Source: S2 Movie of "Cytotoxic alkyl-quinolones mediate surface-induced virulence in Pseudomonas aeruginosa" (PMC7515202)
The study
The authors place the bacterium Pseudomonas aeruginosa together with host cells, mainly the soil amoeba Dictyostelium discoideum, and compare bacteria grown in liquid (planktonic) with bacteria that have been allowed to attach to a surface. They also study bacterial mutants and secreted small molecules.

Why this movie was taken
It is one of a pair of time-lapses, one with planktonic and one with surface-attached bacteria; this is the surface-attached one. Bacteria (strain PA14, apparently wild type; the caption names no mutant) were left to attach to a glass-bottom dish for about 1 h and washed. D. discoideum (strain AX3) was then added at about 50 bacteria per amoeba, covered with a 1.5% agar pad and kept at 25°C. Single panel, phase contrast only, greyscale, no fluorescent marker. One image every 5 min for 200 min (40 frames). No clock, label or scale bar is visible in the frames supplied; the delay between mixing and the first frame is not given.

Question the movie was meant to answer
How do the amoebae and the surface-attached bacteria behave over time when kept together?

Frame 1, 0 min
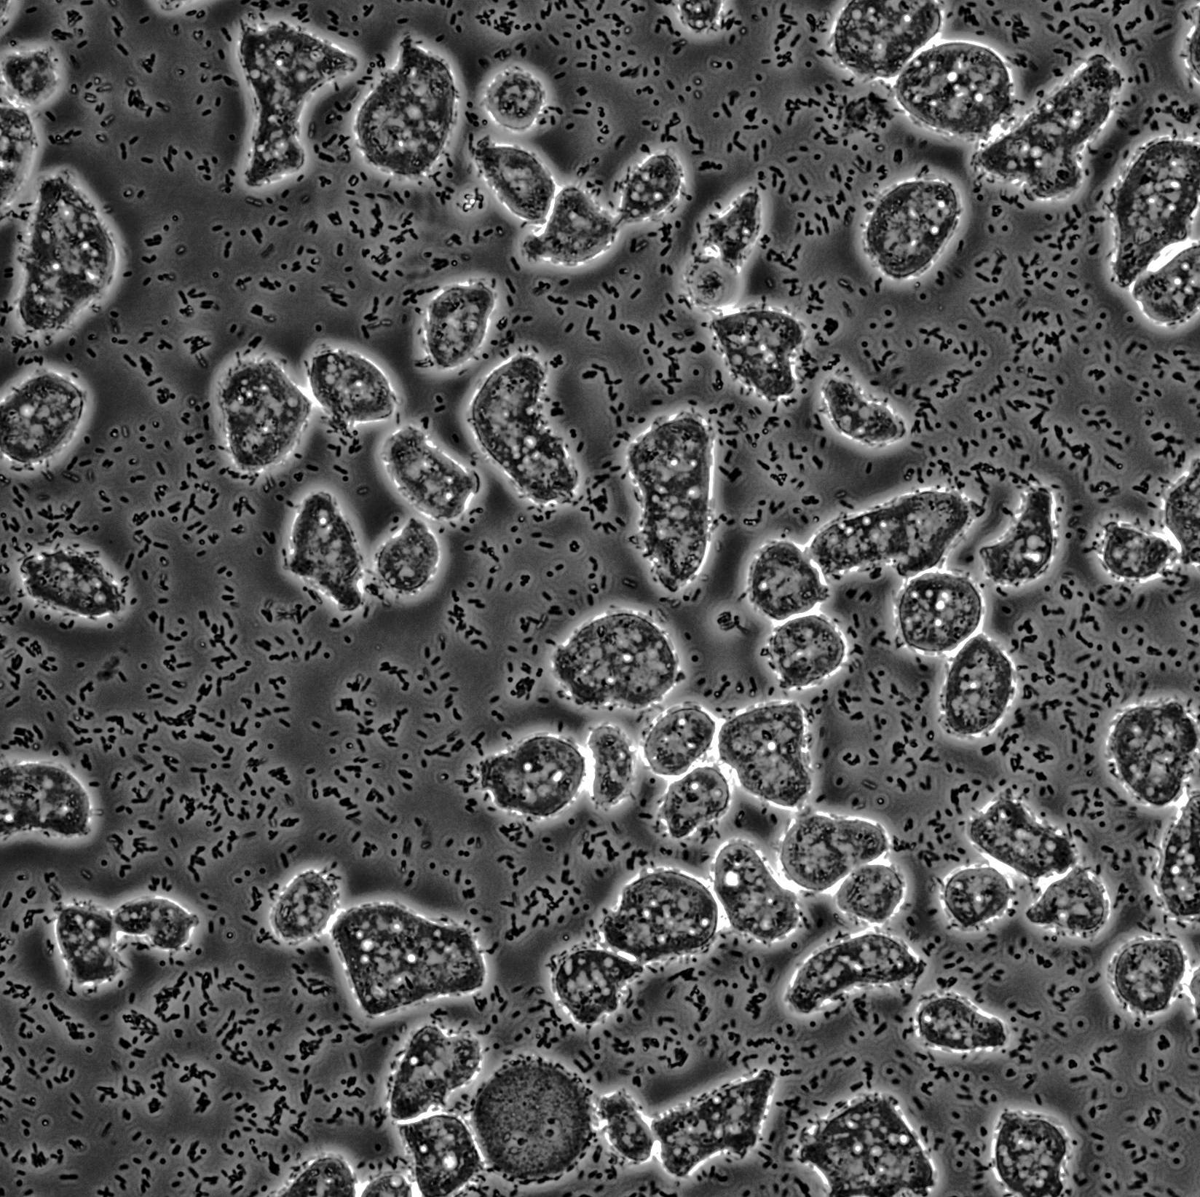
This is a predator facing a prey that can fight back. *Dictyostelium* amoebae normally crawl by actin-driven protrusion, wrap bacteria in phagocytic cups and digest them in acidified vacuoles. *P. aeruginosa* can resist with secreted toxins and small molecules, and in other work attachment to a surface raised its virulence. The experiment asks which side prevails when the bacteria have had about an hour on glass before the amoebae arrive.

At this point most amoebae look intact. They have sharp, refractile borders and a cytoplasm packed with vacuoles and granules, and the agar pad probably flattens them enough to show this. Many are elongated, angular or drawn out at one end, as expected of crawling cells, though one frame cannot show movement; others are rounder. The largest may be multinucleate, which is common in axenic strains grown in suspension. Some dark internal bodies could be ingested bacteria, but phase contrast alone cannot separate them from organelles.

The bacteria lie as single rods, pairs and small groups between the amoebae and against their edges, with no dense microcolonies yet. One large, round amoeba near the lower edge has lost its vacuolar texture and bright border, and is probably dying or already dead. Because the mixing delay is unknown, bacterial killing cannot be assumed as the cause.

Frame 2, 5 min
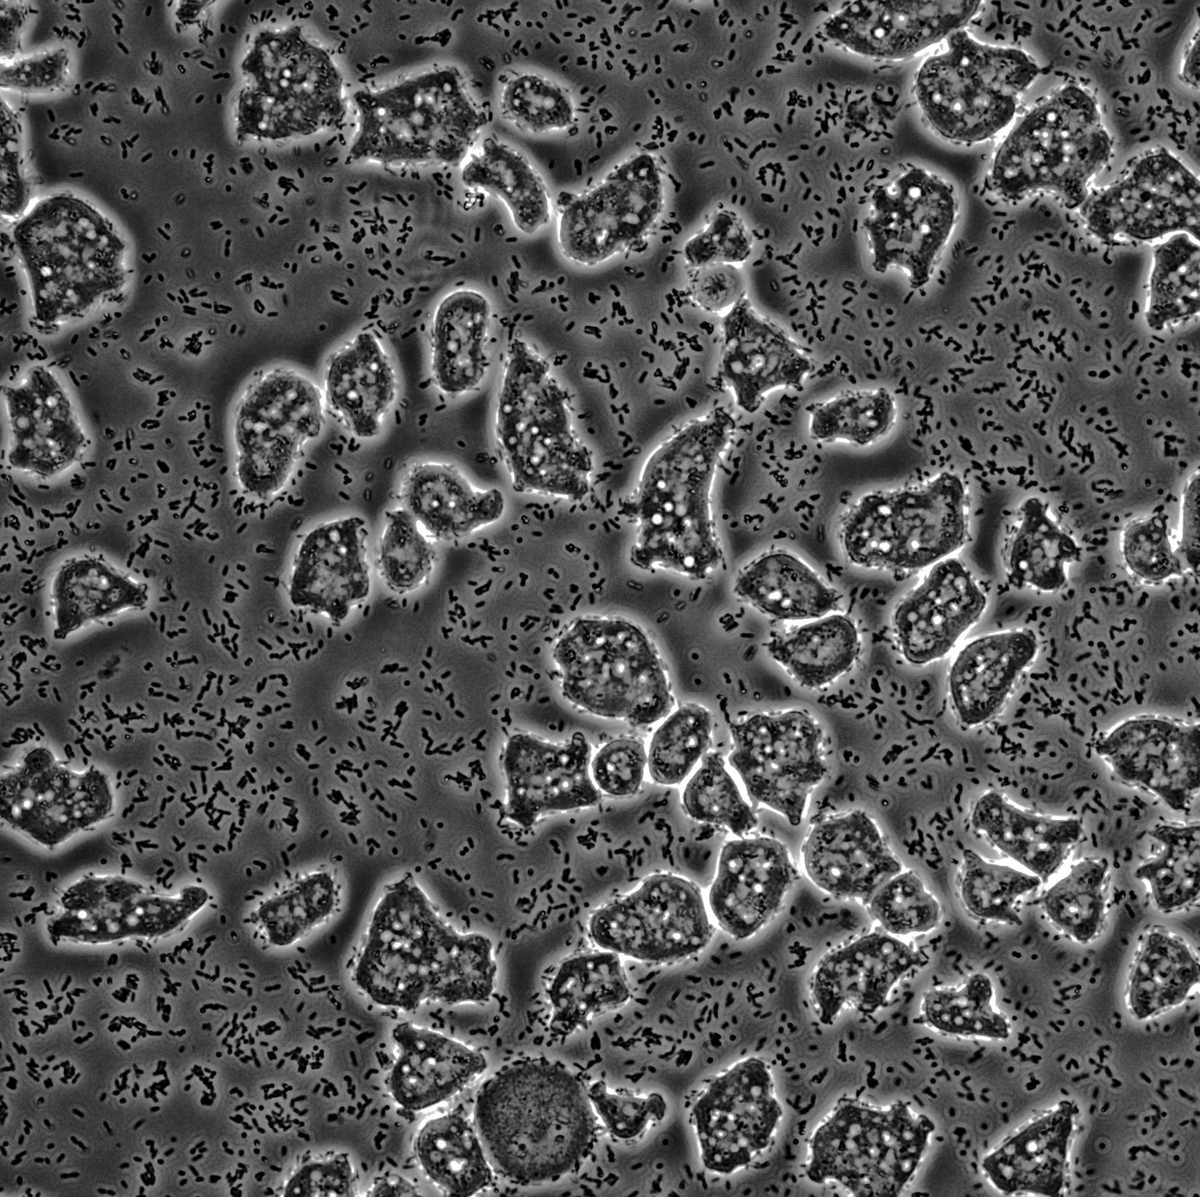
The amoebae are alive and remodelling their cortex, so the bacteria have not immobilised them at this stage. Within 5 min most cells change outline, and many shift by a fraction of a cell length. Several smooth, rounded cells have become angular, with blunt knobs, drawn-out ends and concave notches, as expected if actin pushes out protrusions while myosin II contracts other parts of the cortex. Some notches could be phagocytic or macropinocytic cups, since axenic strains such as AX3 drink heavily, but no bacterium can be followed into a cell at this frame interval.

The large, textureless amoeba keeps its place and round shape while its neighbours deform around it, which strengthens the reading that it is dead or dying. No other cell clearly joins it.

The bacteria remain scattered, with no obvious grazed tracks or microcolonies. Five minutes is too short for appreciable growth, so neither side yet has a visible advantage.

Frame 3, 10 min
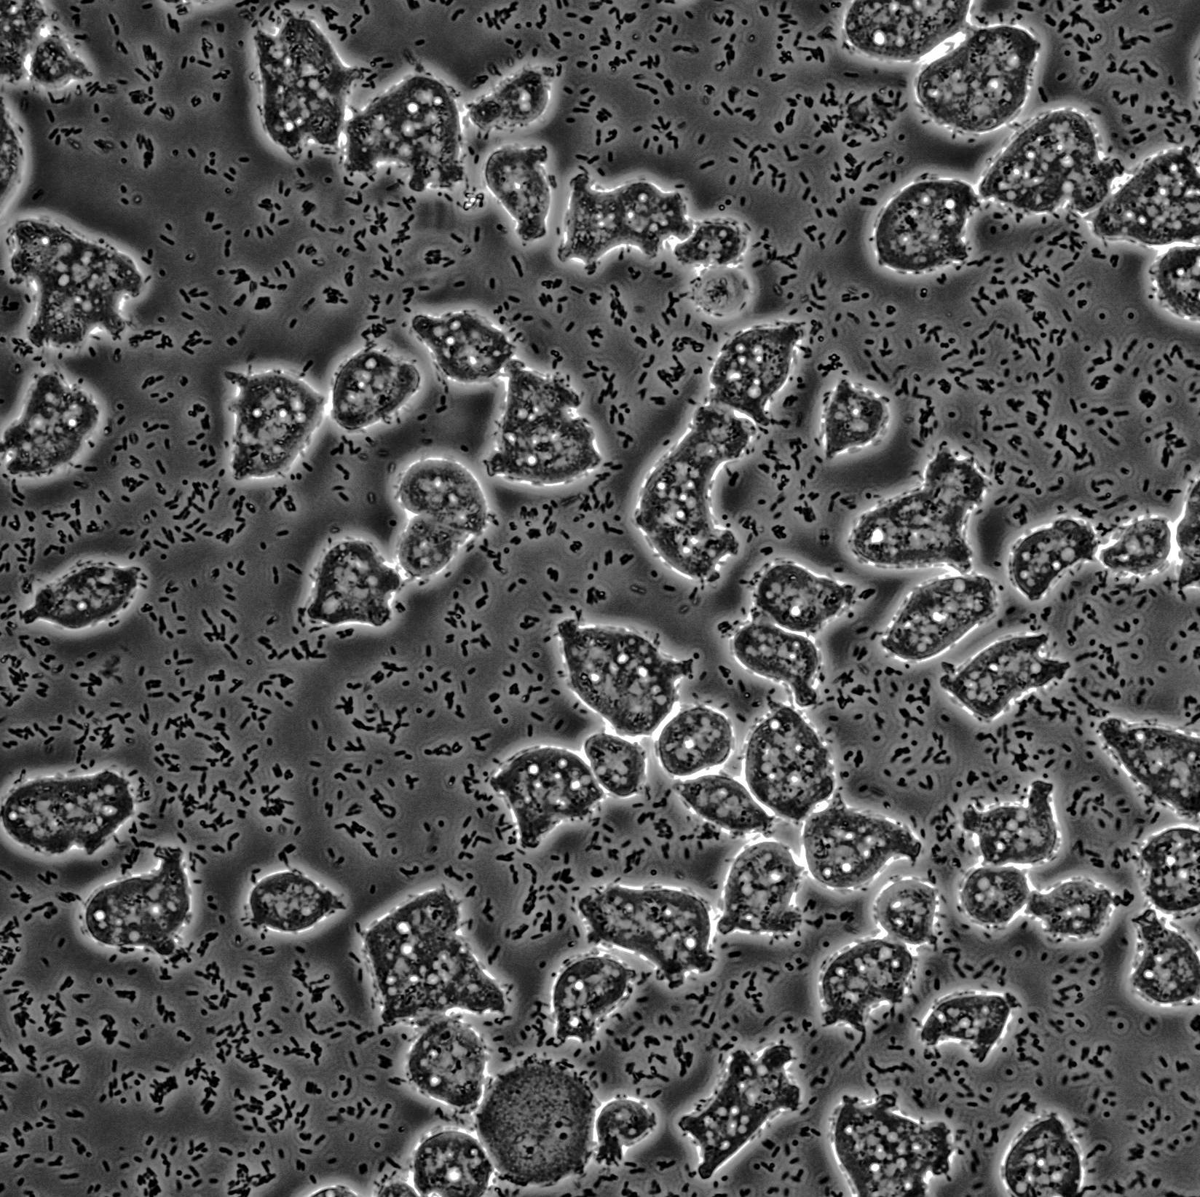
The amoebae are still turning over their actin cortex, and the changes run both ways, which argues for living contractility rather than progressive injury. Near the upper right, a ragged, notched cell has become smooth and nearly round, while smooth ovals elsewhere have grown corners, knobs or hooked ends. Most cells shift by less than a body length. Protrusions probably form and retract without a lasting front, as is common in vegetative *Dictyostelium*, although confinement under agar or contact with bacteria could also limit travel.

Rods line many amoeba margins, so prey is within reach, but contact does not show uptake, and no cleared tracks appear.

The large textureless amoeba remains inert. A small round cell in the upper centre, already faint, has lost more of its border; it may be lysing or may simply lie out of focus. Widespread killing is not evident.

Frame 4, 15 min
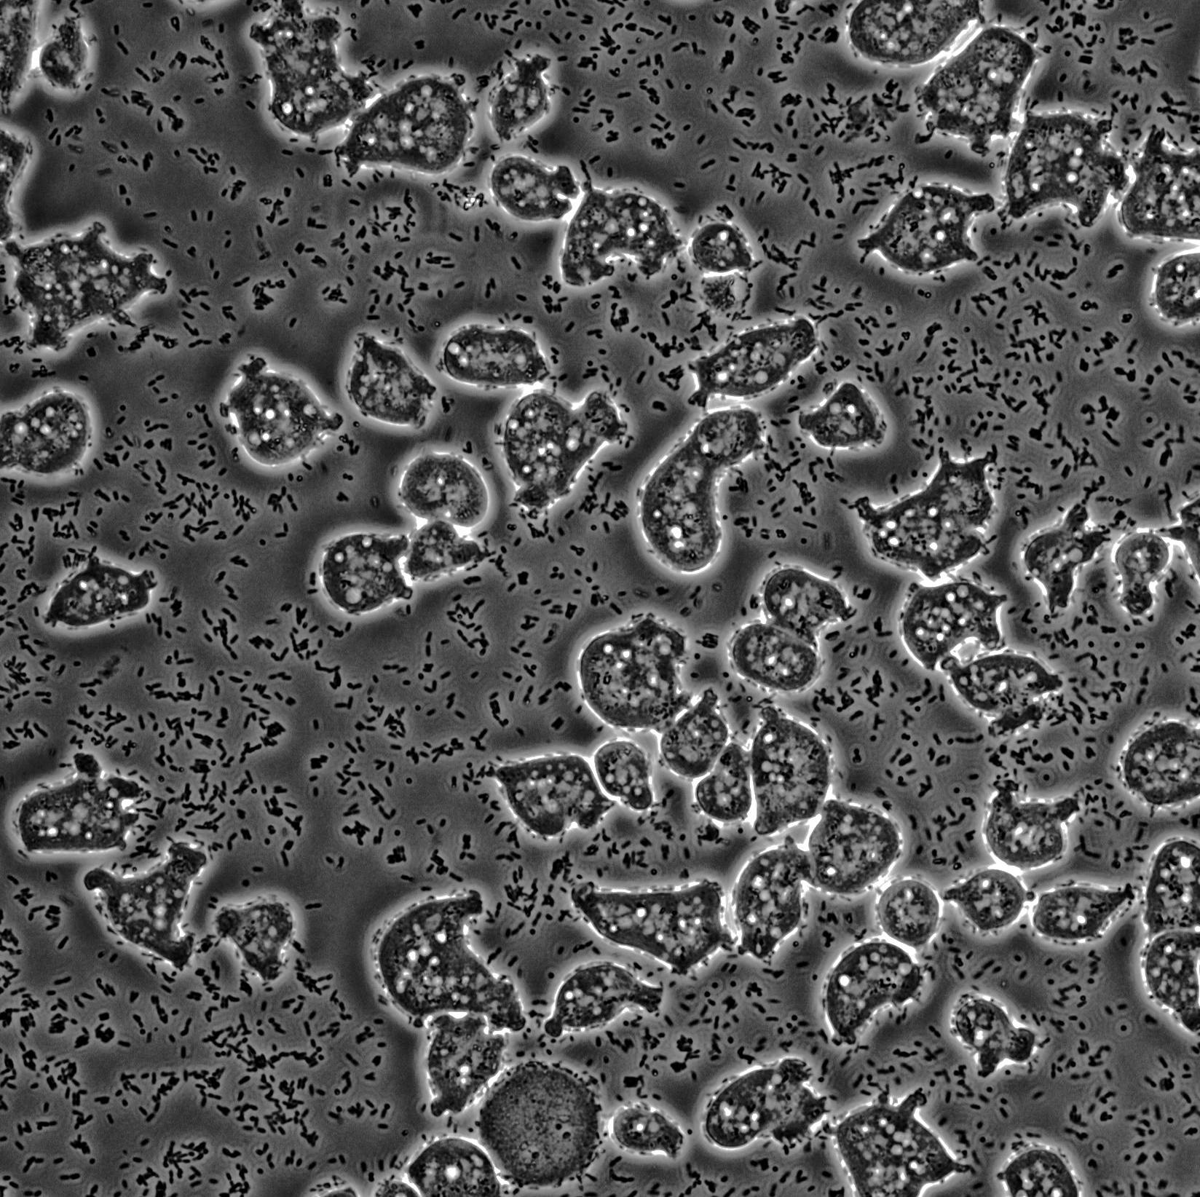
The amoebae remain contractile and keep reversing their shape changes. The upper-right cell that had rounded up has become angular again, with a ragged lower margin, while a tapered cell at the right edge and the long, bent cell near the centre have smoothed. Many protrusions end in dark knobs lacking bright vacuoles, probably because dense cortical actin excludes organelles there. Several concavities are many rods wide, so they fit macropinocytic cups or gaps between two pseudopods better than cups fitted to one bacterium. Two cells at centre right now meet around a small pocket, but no uptake is visible.

The small, faint body in the upper centre stays pale and granular, now pressed against a separate, rounded and well vacuolated amoeba. It has not regained a cytoplasm of its own, so a dying cell or a remnant remains the likelier reading, and its living neighbour shows that poor focus does not explain it.

The textureless amoeba stays inert and alone in that state. Rods remain abundant, without clear grazed tracks or large microcolonies, so neither side has gained visibly.

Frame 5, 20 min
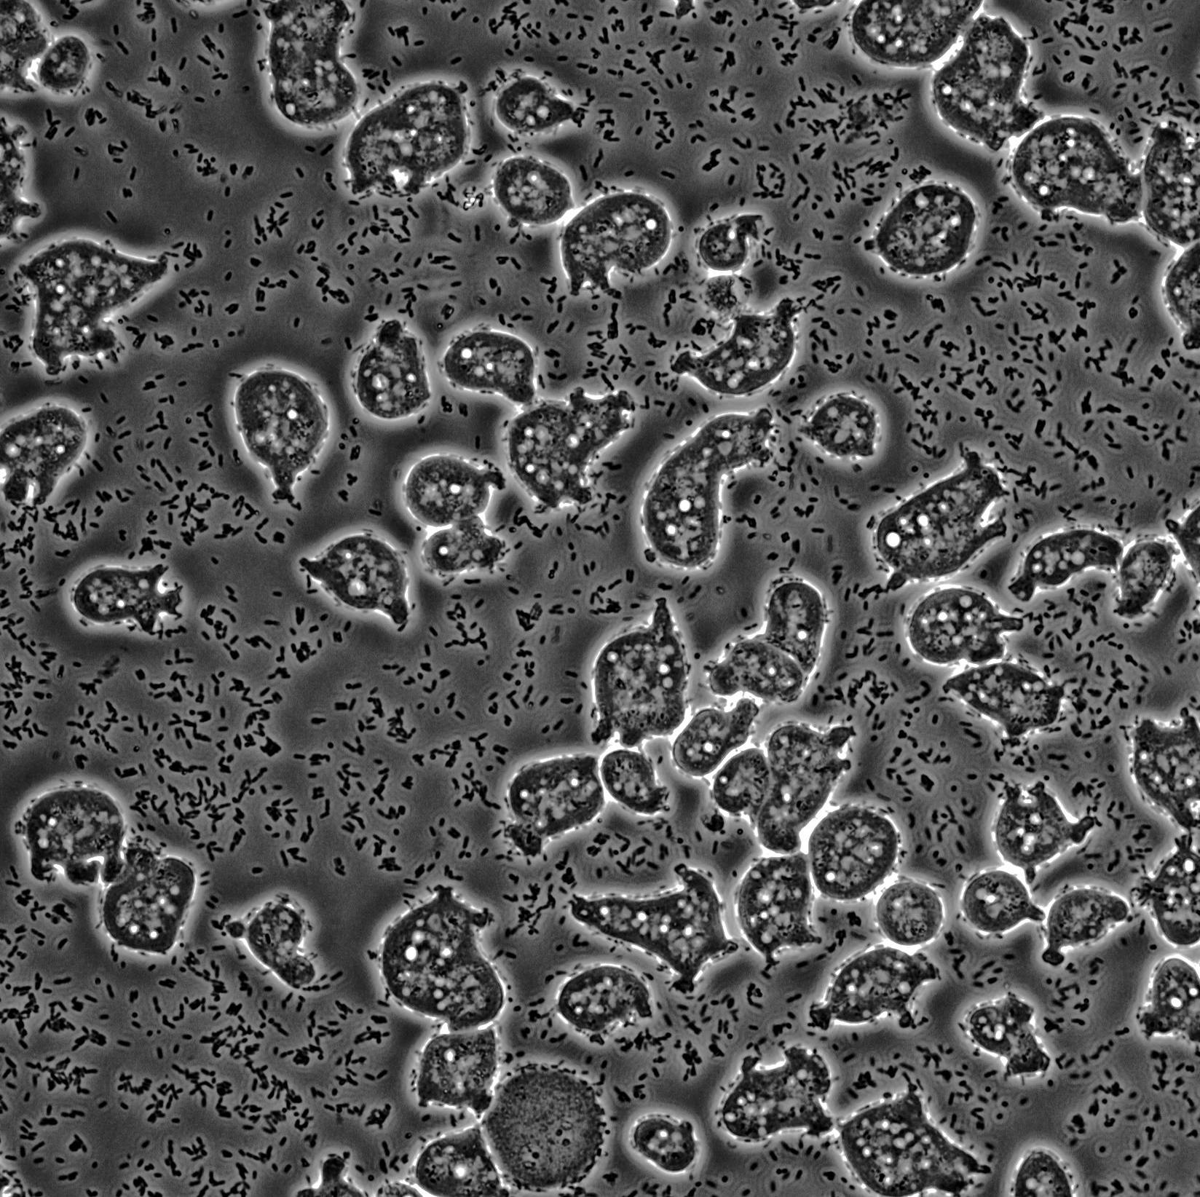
The amoebae still rebuild their cortex within minutes, and their contacts are temporary. The pocket between the two cells right of centre has closed or opened out as both changed shape, and the upper one now bears a narrow finger. One member of the left-central trio has pulled free, while a lower-left pair has met. Actin protrusion and myosin II contraction still explain this; the new contacts could be chance collisions and need not mean aggregation.

The ragged upper-right cell has rounded again. A small cell right of the central cluster stays round while its neighbours remodel; it keeps its vacuoles and border, so it is quiet but not evidently dying.

The faint upper-centre body still lies beside the separate vacuolated cell, which has now grown a hook, so one is motile while the other is inert, as a dying cell or remnant would be. The textureless amoeba is unchanged. Rods remain abundant, without obvious clearing or microcolonies.

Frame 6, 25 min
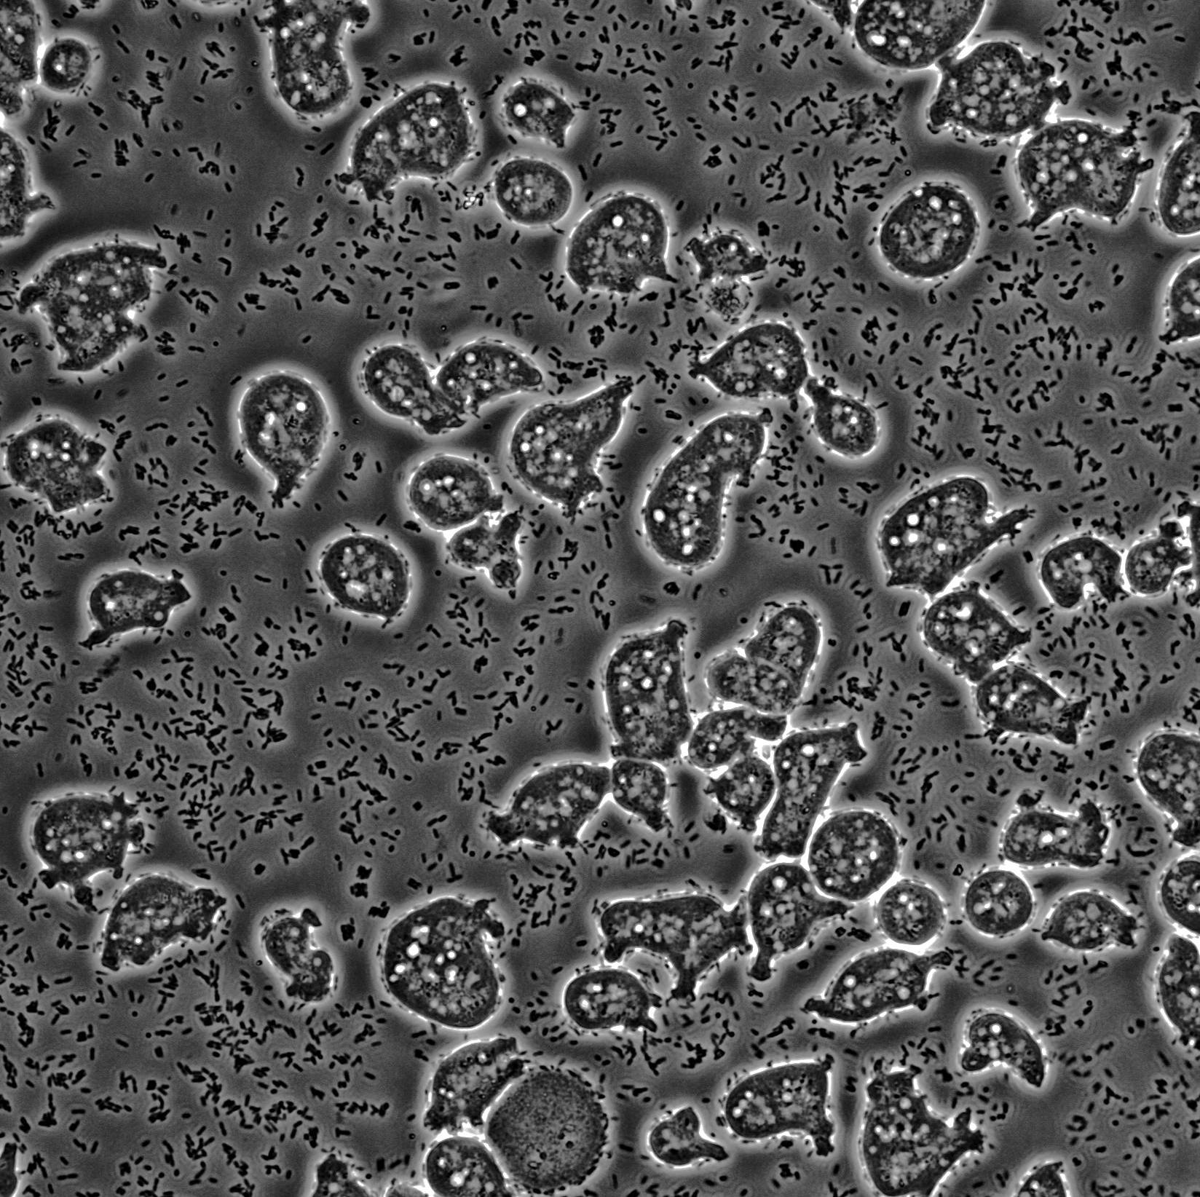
The amoebae still extend and retract actin-driven protrusions, but a few now withdraw them altogether. One small cell at lower right has pulled in its blunt nose and become a nearly perfect disc, and the triangular cell left of centre has lost two of its corners. The upper-right cell that kept switching shape has stayed round this time, and the quiet round cell right of the central cluster still has not moved. All keep their vacuoles and sharp borders, so this is not lysis. A pause in protrusion, mitotic rounding or early toxin stress could each explain it, and recovery would argue against the last.

Most other cells remain active: one near the right edge has opened a deep pocket, much wider than a rod and probably macropinocytic, while the small cell right of centre has stretched a neck to its neighbour.

The faint upper-centre remnant persists, with the small cell now against it. The textureless amoeba is unchanged, and rods show no obvious clearing or microcolonies.

